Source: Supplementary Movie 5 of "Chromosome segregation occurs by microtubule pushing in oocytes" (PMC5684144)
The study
The authors use live imaging, electron tomography, laser ablation and genetic perturbations in Caenorhabditis elegans oocytes to ask which structures and proteins move chromosomes apart in female meiosis.

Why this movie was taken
It is part of the tests of whether the motor dynein at kinetochores matters in meiosis. Fertilized oocytes, dissected from the worm, are filmed through anaphase I. Three panels are stacked: control (top), zwl-1 RNAi (middle; ZWL-1/Zwilch is a member of the RZZ kinetochore complex) and spdl-1 RNAi (bottom; SPDL-1/Spindly is a kinetochore dynein adapter). Both proteins are needed to bring dynein to kinetochores. Green is GFP::α-tubulin (microtubules, including the spindle); magenta is mCherry::H2B (histone, marking chromosomes). Each frame is a maximum projection of 4 z-sections, one every 20 s, with the clock running from -60 to 400 s; time 0 is anaphase onset. Scale bar 5 µm.

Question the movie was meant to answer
How do the spindle and chromosomes behave over time in each RNAi condition compared with the control?

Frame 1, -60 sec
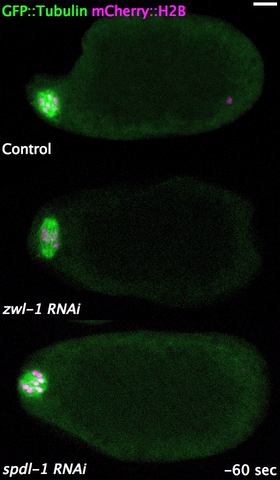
Each oocyte is parked late in metaphase of meiosis I, with its spindle assembled and its homologous chromosomes still together. The worm oocyte builds this small spindle without centrosomes and holds it at the presumptive anterior cortex, so that one chromosome set can be discarded into a polar body. The compact histone mass at the opposite end of the control is almost certainly the sperm DNA, confirming fertilization; in the other two it may lie outside the few planes imaged.

From other work, six bivalents align here, each half cupped by a holocentric kinetochore. The spindle then shortens and rotates end-on to the cortex, and homologs separate as microtubules reorganize between them. Dynein, a minus-end-directed motor, could pull chromosomes poleward from kinetochores. Losing ZWL-1 or SPDL-1 should remove that pool, testing whether it is needed.

All three oocytes have gathered tubulin into a dense spindle around discrete chromosomes, so neither depletion prevents assembly. The zwl-1 spindle is elongated and lies roughly parallel to the cortex, with chromosomes near its middle, as expected before rotation. The control spindle is compact, and the spdl-1 spindle is rounder with more dispersed chromosomes, perhaps viewed obliquely or end-on, so these differences cannot yet be credited to the RNAi.

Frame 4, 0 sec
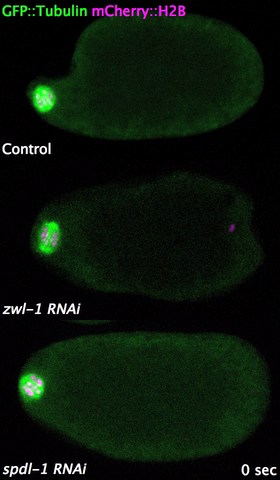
The zwl-1 RNAi oocyte is compacting its spindle as it reaches anaphase onset, so losing ZWL-1 does not block this preparatory step. Its spindle shortens steadily from roughly 9 to 7 µm and widens as it does so, while still lying mostly along the cortex. The control spindle shrinks only slightly and the spdl-1 spindle barely changes, but both may be seen partly down their axis, where shortening would not show. The control fits that view best: at -40 s its chromosomes form five masses around a sixth, the rosette expected when the six bivalents are viewed from a pole.

In other work, this shortening depends on APC/C activation and continues as the spindle rotates (PMC10775986); rotation uses dynein at the spindle poles. That pool is recruited separately from the kinetochore pool, probably explaining why losing ZWL-1 spares the start of this sequence.

The chromosomes remain inside the tubulin mass. The two rows in the zwl-1 spindle run along its length and were already forming before time 0, so they may be bivalents around the spindle rather than separated homologs. Sperm DNA now appears in the zwl-1 oocyte, confirming fertilization, and has left the control's imaged planes.

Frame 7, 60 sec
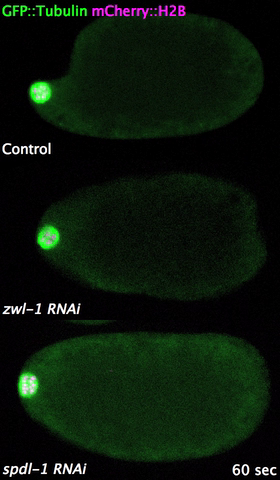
All three oocytes are now shrinking their spindles, so losing ZWL-1 or SPDL-1 does not block compaction. The zwl-1 spindle changes most, shortening from about 7 to 5 µm and becoming nearly round, mainly between 20 and 60 s. Its spindle hardly moves; the edge of the anterior cytoplasm comes in to meet it, closing the gap from about 1.7 to 0.8 µm. The control spindle rounds up while travelling into the anterior tip, and the spdl-1 spindle, already against the cortex, narrows mostly perpendicular to it.

The spdl-1 chromosomes show reorientation best. Their oblique strips give way by 40 s to two rows, one facing the cortex and one the cytoplasm, about 1.5 µm apart and still joined by histone signal. This is consistent with rotation to end-on and with paired homologs being resolved within aligned bivalents, at the very start of their parting. Rotation is probably also under way in zwl-1, whose cortex-parallel long axis is lost. Its two earlier rows collapse into a tight cluster rather than moving apart, supporting the view that they were not segregated homologs.

No oocyte yet has a clear gap between sets, so kinetochore dynein's role in separation remains largely untested. Sperm DNA passes through the imaged planes in the control and spdl-1 oocytes, supporting fertilization of all three.

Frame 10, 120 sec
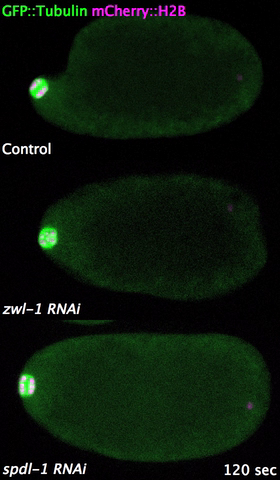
Homologous chromosomes are now moving apart in the control and spdl-1 RNAi oocytes while their spindles are still shortening. In spdl-1, the gap between the cortex-facing and cytoplasm-facing rows deepens from 80 s and is clear by 100 s. The control sets part between 100 and 120 s, along an axis oblique to the oocyte's length. Centre-to-centre separation is roughly 2 µm in each. The spdl-1 axis is end-on to the cortex, so its earlier narrowing was probably pole-to-pole shortening.

Over this minute the tubulin array shrinks along the separation axis from about 4 to 3.3 µm in both, as the sets spread toward its ends; tubulin still covers the chromosomes but thins on their outer faces. Chromosomes approaching the ends of a shrinking spindle fits anaphase A, which other work attributes to kinetochore-dependent pulling, followed by a pushing phase from microtubules between the sets (PMC10775986). Dense tubulin already fills the gap here, so either force could act. Without SPDL-1 this first separation starts at least as early as in the control, arguing against a requirement for Spindly-recruited dynein even when pulling would matter most, if depletion was effective. Another dynein pool is not excluded.

The zwl-1 chromosomes show only a faint cleft within a small round spindle; a delay or an oblique view could explain this.

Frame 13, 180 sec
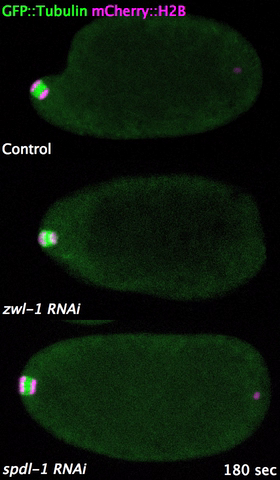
Homologs are now segregating in all three oocytes, including after ZWL-1 depletion, where two sets emerge by about 140 s and are distinct at 180 s. One zwl-1 set faces the cortex and the other the cytoplasm, so this initially cortex-parallel spindle has turned end-on. Its sets are about 2.1 µm apart, against about 2.5 µm in the control and 2.3 µm in spdl-1. The control passed that distance near 120 s, so zwl-1 runs behind by less than a minute on this clock; its later rotation or an oblique view could account for that.

The control and spdl-1 sets move apart slowly, at roughly 0.5 µm/min. Tubulin fades from the outer faces of their chromosomes but stays dense between them, so the array now ends inside the sets; zwl-1 chromosomes still overlap more tubulin, consistent with a slightly earlier stage. Losing outer microtubules while separation continues leaves little polar array to pull along, favouring outward push from the central spindle, probably by microtubule growth or sliding. Neither RZZ- nor Spindly-dependent dynein appears essential, assuming effective depletion.

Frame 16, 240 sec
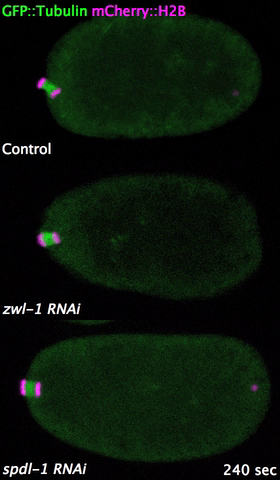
Central spindles are elongating in all three oocytes, carrying homolog sets apart faster than before, at roughly 0.8-1.1 µm/min: to about 3.6 µm in the control and 3.0-3.1 µm in zwl-1 and spdl-1. The zwl-1 sets keep pace with the control, about half a minute behind, and lose most of their overlapping tubulin. With dense microtubules confined between sets and no obvious outer array, outward pushing is the simplest explanation, and other work assigns this phase to the elongating microtubule array between homologs (PMC10775986). Kinetochore dynein appears dispensable for rate as well as onset, although depletion and polar dynein are not tested here.

The anterior cortex now begins to partition the sets. As the control's lobe and adjacent indentation smooth out, its outer set projects beyond the main cytoplasmic outline and its central spindle narrows. The outer spdl-1 set also projects outward, while the zwl-1 set remains at the anterior tip. This suggests early polar-body extrusion, with actomyosin probably reshaping the cortex; no completed abscission is visible. Sperm DNA shifts in the control and drifts through the zwl-1 planes, probably carried by cytoplasmic flow.

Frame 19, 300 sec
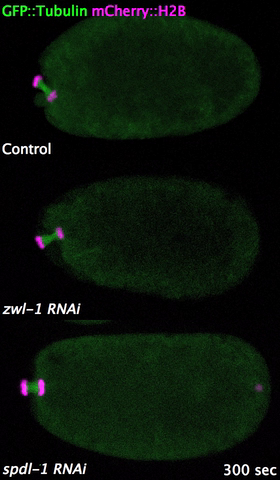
All three oocytes are now in late anaphase I, stretching and thinning their central spindles while the cortex remodels around them. Homolog sets reach about 4.6 µm apart in control and zwl-1, but only about 3.6 µm in spdl-1. Over this minute the zwl-1 sets separate fastest, at about 1.5 µm/min, against about 1 in the control and 0.5 in spdl-1. The spdl-1 slowing may reflect its early start, a tilt out of the imaged planes or variation between oocytes; one example cannot tie it to Spindly. The zwl-1 oocyte, last to resolve its sets, has caught up with the control, so RZZ loss still does not limit segregation.

Midzone microtubules narrow to a thin rod in the control and a waisted bundle in both depletions, widest in spdl-1. Microtubule loss or bundling, or squeezing by the polar-body contractile ring, could cause this; the ring is unlabelled. A small cytoplasmic bleb swells beside the control spindle from 280 s, and the zwl-1 anterior cytoplasm recedes around its spindle, consistent with cortical contractility. The control and zwl-1 spindles also tilt, probably with this remodelling. The midzone tubulin still links the sets, so no abscission is evident.

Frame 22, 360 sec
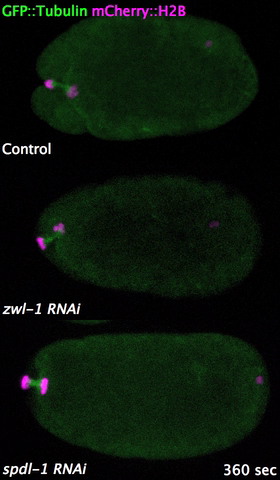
All three oocytes are ending anaphase I: homolog separation is slowing as their central spindles thin. The control sets reach about 5.2 µm apart and spdl-1 about 4 µm, gaining only about 0.6 and 0.4 µm over this minute; the zwl-1 sets peak near 5 µm at 340 s and have levelled off. The spdl-1 sets are still widening, so the shorter distance does not look like an earlier stall. Midzone tubulin fades to a thread in control and zwl-1 but remains thicker and brighter in spdl-1. Microtubule disassembly or constriction could explain the thinning; a link still persists, so abscission is not evident.

The control cortex changes most. Its small bleb swells into a broad lobe by 340 s, and a fold then cuts inward beside it, leaving the outer set in a notch. The zwl-1 cytoplasm refills around its spindle. These movements probably reflect actomyosin contractility and pressure-driven flow, which may also shift sperm DNA back into the imaged planes. The inner control and zwl-1 sets become clumpier, perhaps from turning or loosening.

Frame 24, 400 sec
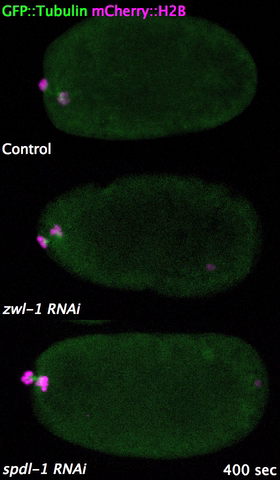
All three oocytes have stopped separating their homologs, and midzone microtubules are waning in control and zwl-1. The sets draw back in every oocyte: the control widens to about 5.6 µm at 380 s and falls to about 5 µm by 400 s, zwl-1 falls from about 4.9 to 3.7 µm, and spdl-1 from about 4 to 3.4 µm, mostly in the last 20 s. Loss of outward push as midzone microtubules disassemble, cortical recoil or tilt could cause this. It follows segregation and occurs in the control too, so it does not indicate a need for kinetochore dynein.

Midzone tubulin nearly vanishes in the control, fades in zwl-1 and shortens to a bright stub in spdl-1, while tubulin now overlaps the inner chromosomes in all three and also the outer set in zwl-1. On the inner set this may be the start of meiosis II spindle assembly, which in other work builds around the retained set; in zwl-1, leftover midzone tubulin is as likely.

The control's fold opens and its lobe rejoins the oocyte by 400 s, so that fold was transient contractility rather than a completed division. Shallow furrows indent the zwl-1 cortex; in other work, actomyosin makes such furrows across normal oocytes in anaphase B (PMC10569601). The outer sets sit at or beyond the cytoplasmic edge, but without a membrane marker abscission cannot be confirmed.

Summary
The worm oocyte segregates homologs with a small acentrosomal spindle at the anterior cortex, so one set can be discarded. From -60 to 60 s all three oocytes compact this spindle into a short, tubulin-dense body. The zwl-1 spindle shows this best, shrinking from about 9 to 5 µm and turning from cortex-parallel to end-on by about 140 s. Chromosomes line up in two rows by 40 s in spdl-1 and a gap opens at 80-100 s; sets part at 100-120 s in control and about 140 s in zwl-1. This first separation, to about 2 µm, happens while the control and spdl-1 spindles are still shortening, as in anaphase A. Tubulin then fades outside the sets but stays dense between them, and this central spindle elongates as the sets part faster, at about 0.8-1.1 µm/min and briefly 1.5 µm/min in zwl-1. Outward pushing by midzone microtubules is the simplest reading of this second phase, though the movie does not measure force. By 300 s the midzones narrow and the outer sets project from the anterior. Separation peaks at 340-380 s, at about 5.6 µm in control, 5 µm in zwl-1 and 4 µm in spdl-1, then falls slightly. By 400 s midzone tubulin has nearly gone in control and faded in zwl-1; completed abscission is not shown.

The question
The movie answers this clearly for these three oocytes, but only partly as a general test. After zwl-1 or spdl-1 RNAi, the spindle compacts (60 s), homologs separate around a microtubule-rich midzone (180 s), and the midzone elongates and thins (300 s), as in the control. The zwl-1 lag of under a minute is made up by 300 s and may reflect late rotation or viewing angle. The spdl-1 sets separate more slowly after 240 s and end about 1.5 µm closer than the control's, but both sets still part cleanly. Kinetochore dynein recruited through RZZ and Spindly therefore appears dispensable for anaphase I movement, in both the early shortening and the later elongating phase. A later independent study agrees for ZWL-1: its depletion removed detectable kinetochore dynein in oocytes without significant segregation defects (PMC10329006). One oocyte per condition, depletion not shown here and projected distances leave small effects unresolved. Polar dynein is not tested.

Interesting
First, the separated sets draw back at the end in all three oocytes, by about 0.6 µm in control and spdl-1 and more than 1 µm in zwl-1. The movement is clear in projection; loss of midzone support, cortical recoil or tilt could explain it, and because the control does it too, a link to the depletions is doubtful. Full three-dimensional tracking in many oocytes, plus late midzone ablation, would test it.

Second, the anterior cortex deforms and recovers: the control grows a lobe and fold (280-360 s) that rejoins by 400 s, and zwl-1 cytoplasm recedes, then refills. The movements are clear, but actomyosin contractility as their cause is only probable, and mounting pressure could contribute. Imaging myosin and a membrane marker, with myosin inhibited, would test this and show whether abscission follows.

Third, tubulin overlaps the inner chromosomes again by 400 s, more than the outer set in control and spdl-1 but equally on both in zwl-1. This may be early meiosis II spindle assembly around the retained set, with moderate confidence; leftover midzone microtubules are an alternative. Longer imaging with a growing-plus-end marker such as EBP-2 would distinguish them.

